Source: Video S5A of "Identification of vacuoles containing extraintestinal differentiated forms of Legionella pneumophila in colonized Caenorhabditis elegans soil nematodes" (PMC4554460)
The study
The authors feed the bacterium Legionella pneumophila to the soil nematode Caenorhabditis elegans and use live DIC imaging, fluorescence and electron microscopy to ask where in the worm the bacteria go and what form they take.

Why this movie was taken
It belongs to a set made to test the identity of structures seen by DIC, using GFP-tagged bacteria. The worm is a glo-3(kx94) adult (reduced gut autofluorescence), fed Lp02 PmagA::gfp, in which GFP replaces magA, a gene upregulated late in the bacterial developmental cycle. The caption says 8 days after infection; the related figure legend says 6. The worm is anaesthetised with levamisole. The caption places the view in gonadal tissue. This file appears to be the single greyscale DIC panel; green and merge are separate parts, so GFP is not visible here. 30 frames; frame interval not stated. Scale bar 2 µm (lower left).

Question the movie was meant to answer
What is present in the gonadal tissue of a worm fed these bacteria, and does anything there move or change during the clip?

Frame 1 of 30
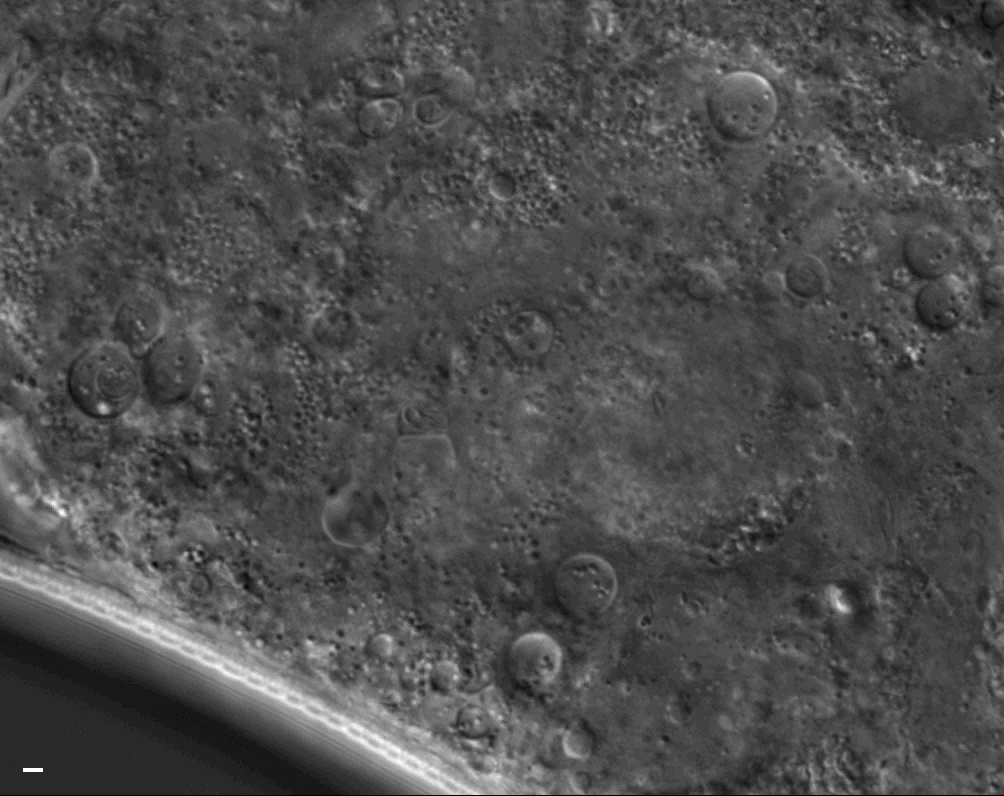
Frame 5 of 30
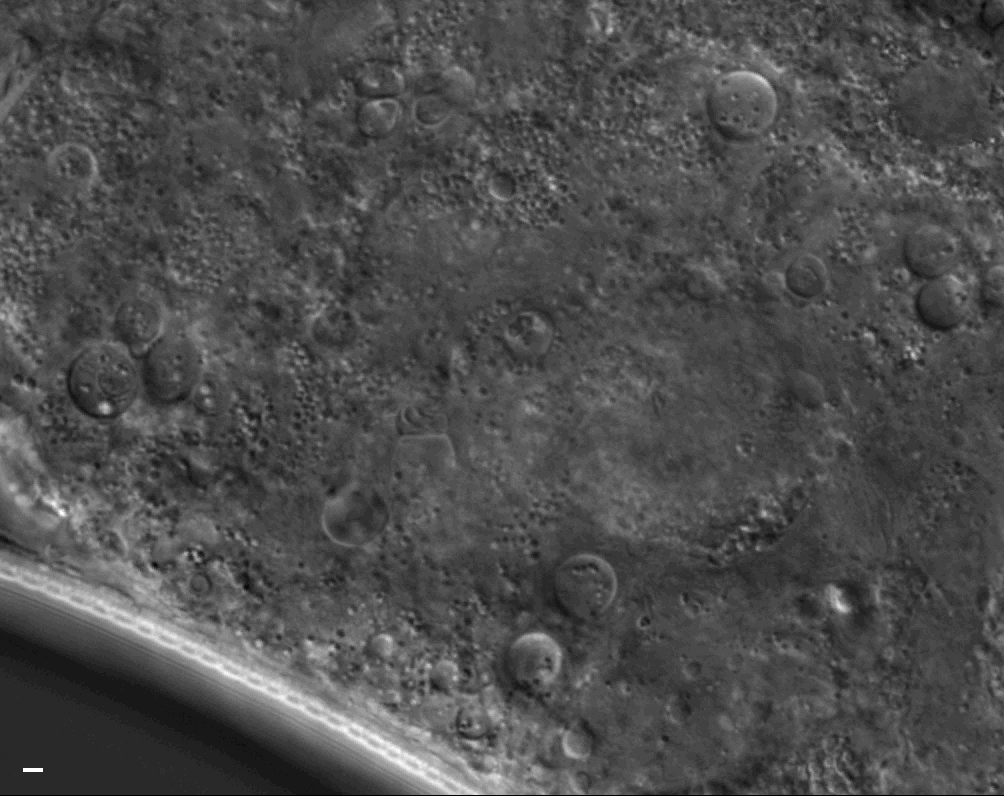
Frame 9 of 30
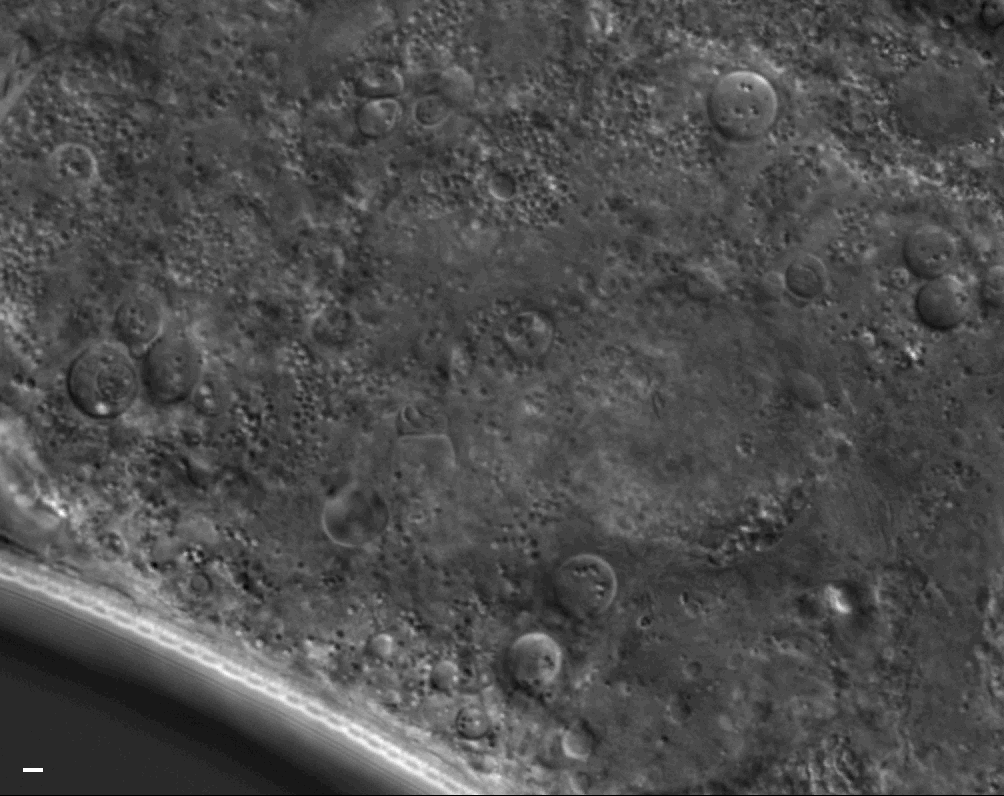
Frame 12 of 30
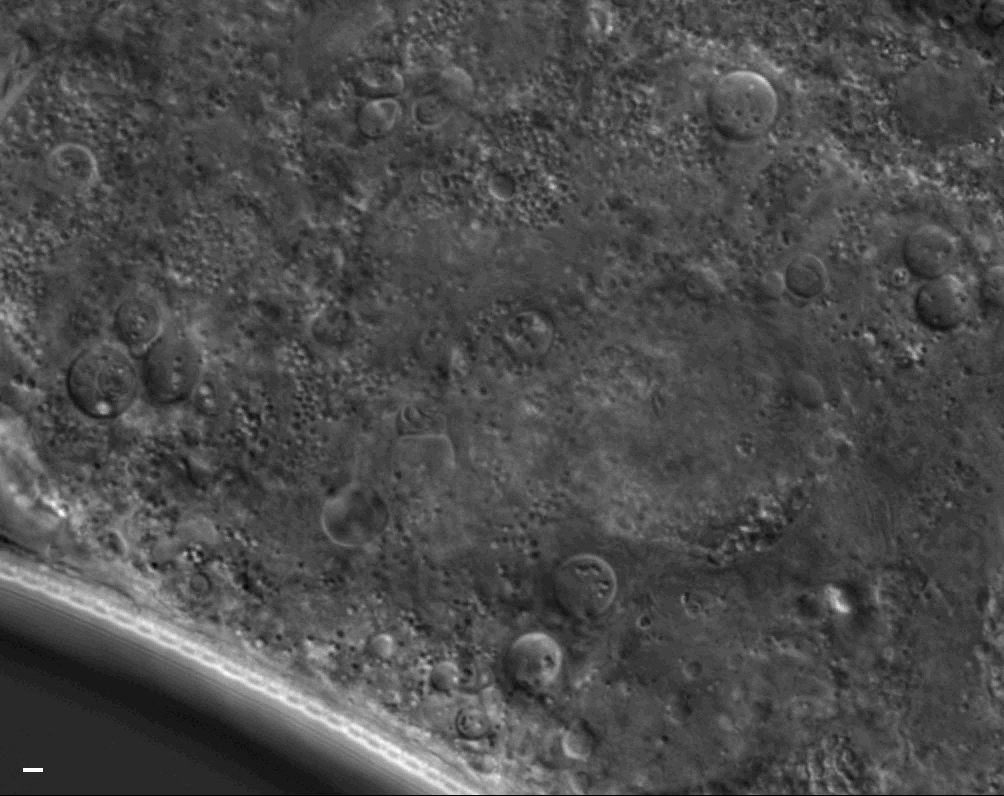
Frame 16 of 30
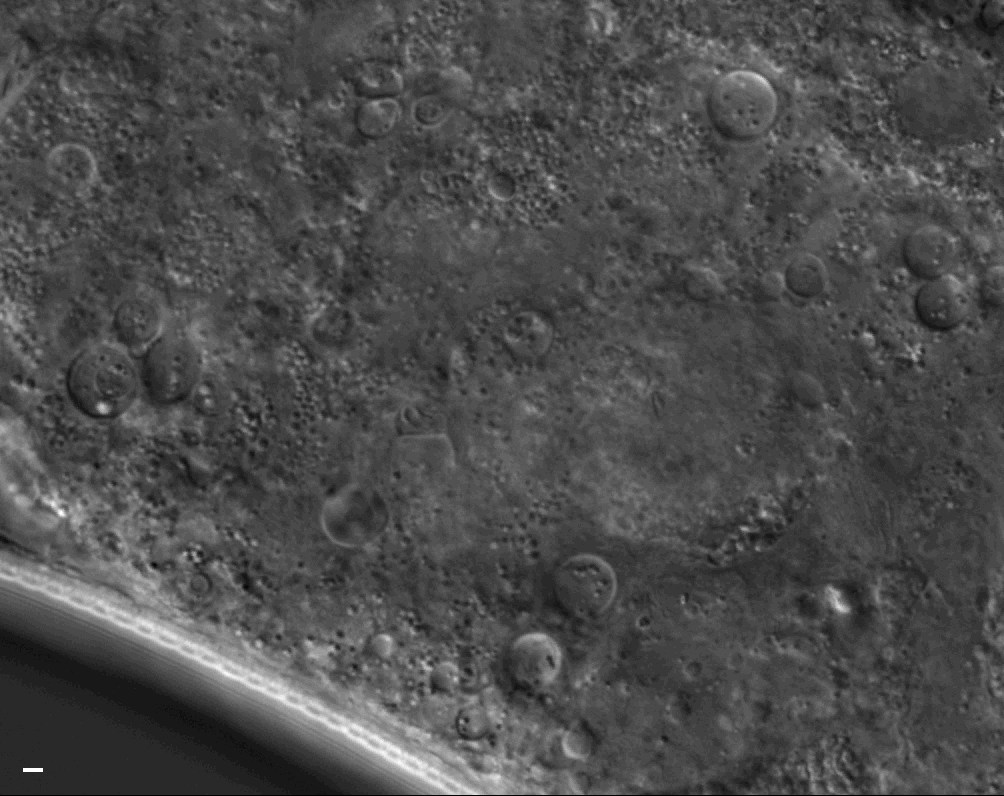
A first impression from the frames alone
Nested ring within a vacuole, with specks crowded over the ring and sparse in the surrounding lumen. Seen: a ring of roughly 3-4 µm lies off-centre in a vacuole of about 6-7 µm. Specks at or over the ring rearrange at nearly every frame, few lie in the rest of the lumen, and a bright inclusion at the vacuole edge never moves. Freely mixing particles should spread through the whole lumen, so this uneven density suggests the ring is a real barrier with its own fluid interior. Inference: an engulfed cell or vesicle, an intralumenal vesicle of a lysosome-like vacuole, or a bacterial vacuole taken up by a second host compartment. The notes describe the ring; the density difference is the additional evidence.

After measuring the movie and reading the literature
Ring inside a vacuole holds extra jiggling specks
In one infected worm, one 7-micrometre vacuole contains a stable smaller ring with about twice as many jiggling specks per area as the fluid around it, but neighbouring vacuoles without an obvious ring are about as uneven, so the crowding does not show that the ring is a sealed compartment.

What could not be shown comes first. A sealed inner compartment needs specks that never cross the ring, or a depth series. Neither is available: there is one focal plane, and the speck pattern changes completely between frames. Three tests that could be run did not favour a barrier. Motion is about as uneven in nine comparison vacuoles, where the best quarter-area disc holds 41-74% of it against 51% here. The fall in motion at the ring's left line, 2.7-fold, is matched by 3-30% of random arcs in six comparison vacuoles. Specks lose their pattern equally fast inside and outside, so nothing points to a separate fluid.

What is seen is real but modest. In one vacuole of 7 µm, a pale off-centre ring of 3-3.6 µm is measurable in 30 of 30 frames. Speck density over it is about twice that of the surrounding lumen, in 30 of 30 frames, where quiet tissue gives no detections. The lumen is not empty: two specks jiggle in place throughout. The bright inclusion wobbles slightly rather than being fixed.

I still favour a body nested in the vacuole, at 55%, mainly because both outlines are sharp in one plane and the ring is stable. That is inference. An overlapping or indenting neighbour is the main rival. Other nested outlines lie in this field, but no speck-filled ring was seen in 3 independent movies. No uninfected worm was checked.

The matched green movie adds one fact. The ring shows no green signal. A single green spot lies outside the ring at a caged lumen speck in 27 of 30 frames and moves about 2.3 pixels per frame, where stationary spots move 0.36-0.5. Chance overlap with the two caged sites is about 0.008, though this was chosen after seeing it. A GFP-bearing bacterium or debris is likely; residual autofluorescence is possible, since glo-3 worms keep some. The clipped display cannot say whether the ring's specks are dark bacteria or host particles.

The paper reports motile, partly fluorescent coccoid forms in vacuoles and membrane whorls in a smaller gonadal vacuole. I found no nested ring in the passages and figures read; Figure 3B, credited to this video, shows a different field. Vesicles within worm phagosomes are known. This is one modest example of a known kind.

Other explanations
1. Overlap: a second speck-filled vacuole above, below or indenting the large one; about 27%. For: a tight cluster, single plane, softer right boundary. Against: both outlines sharp together, and the ring stays within the outer outline in all frames.
2. Local gathering without a barrier (tethering, gel-like contents, settling), the ring being an unrelated fold; about 13%. For: vacuoles at x590,y583, x537,y660 and x928,y250 concentrate 67-74% of motion in a quarter of their area with no clear ring; random arcs often match the step; two lumen specks are plainly caged. Against: crowding fills the ring and coincides with its left line.
3. Optical fringe or ghost of the vacuole wall; about 5%. For: faint concentric arcs near the lower right wall. Against: off-centre ring with different speck density across it.
Nested inside the leading reading: a bacterial vacuole taken up by a second compartment, about 8%.
Green spot: GFP-bearing bacterium or debris, versus residual autofluorescence; glo-3 worms still show weak puncta in the paper's Figure S2.

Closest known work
Nearest: PMC4554460 (opened, passages): the same recording; motile coccoid specks in vacuoles, mixed GFP, membrane whorls by EM. New here: one ring within a vacuole, its speck density, and a mobile green spot outside the ring.
PMC8769646 (opened, passages): C. elegans autophagosomes fuse to phagosomes and release inner vesicles into the lumen; same idea of a vesicle inside a host vacuole, but embryos, uninfected, fluorescent markers.
PMC10023159 (opened, passages): worm skin cells engulf large neuronal vesicles that break into smaller ones; different tissue.
PMC4832178 (opened, passages): enlarged Legionella vacuoles with many bacteria in Paramecium; no nesting in passages read.
Openings only, not opened: PMC3378273, PMC5998035 (ageing gonad and uterine growths), PMC7004041 (vesicles inside endosomes).

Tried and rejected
First ring fit locked onto the bright inclusion and was discarded; refit on the left arc favoured a small radius, so densities were repeated with a hand-set disc over the whole ring, with the same conclusion. Ring disc is not the unique best placement. The step at the ring line was kept only as weak evidence after random arcs matched it in 3-30% of placements. Tracking across the ring abandoned: the pattern decorrelates in one frame. DIC and green spot positions do not match frame by frame; only co-location over the movie is claimed.

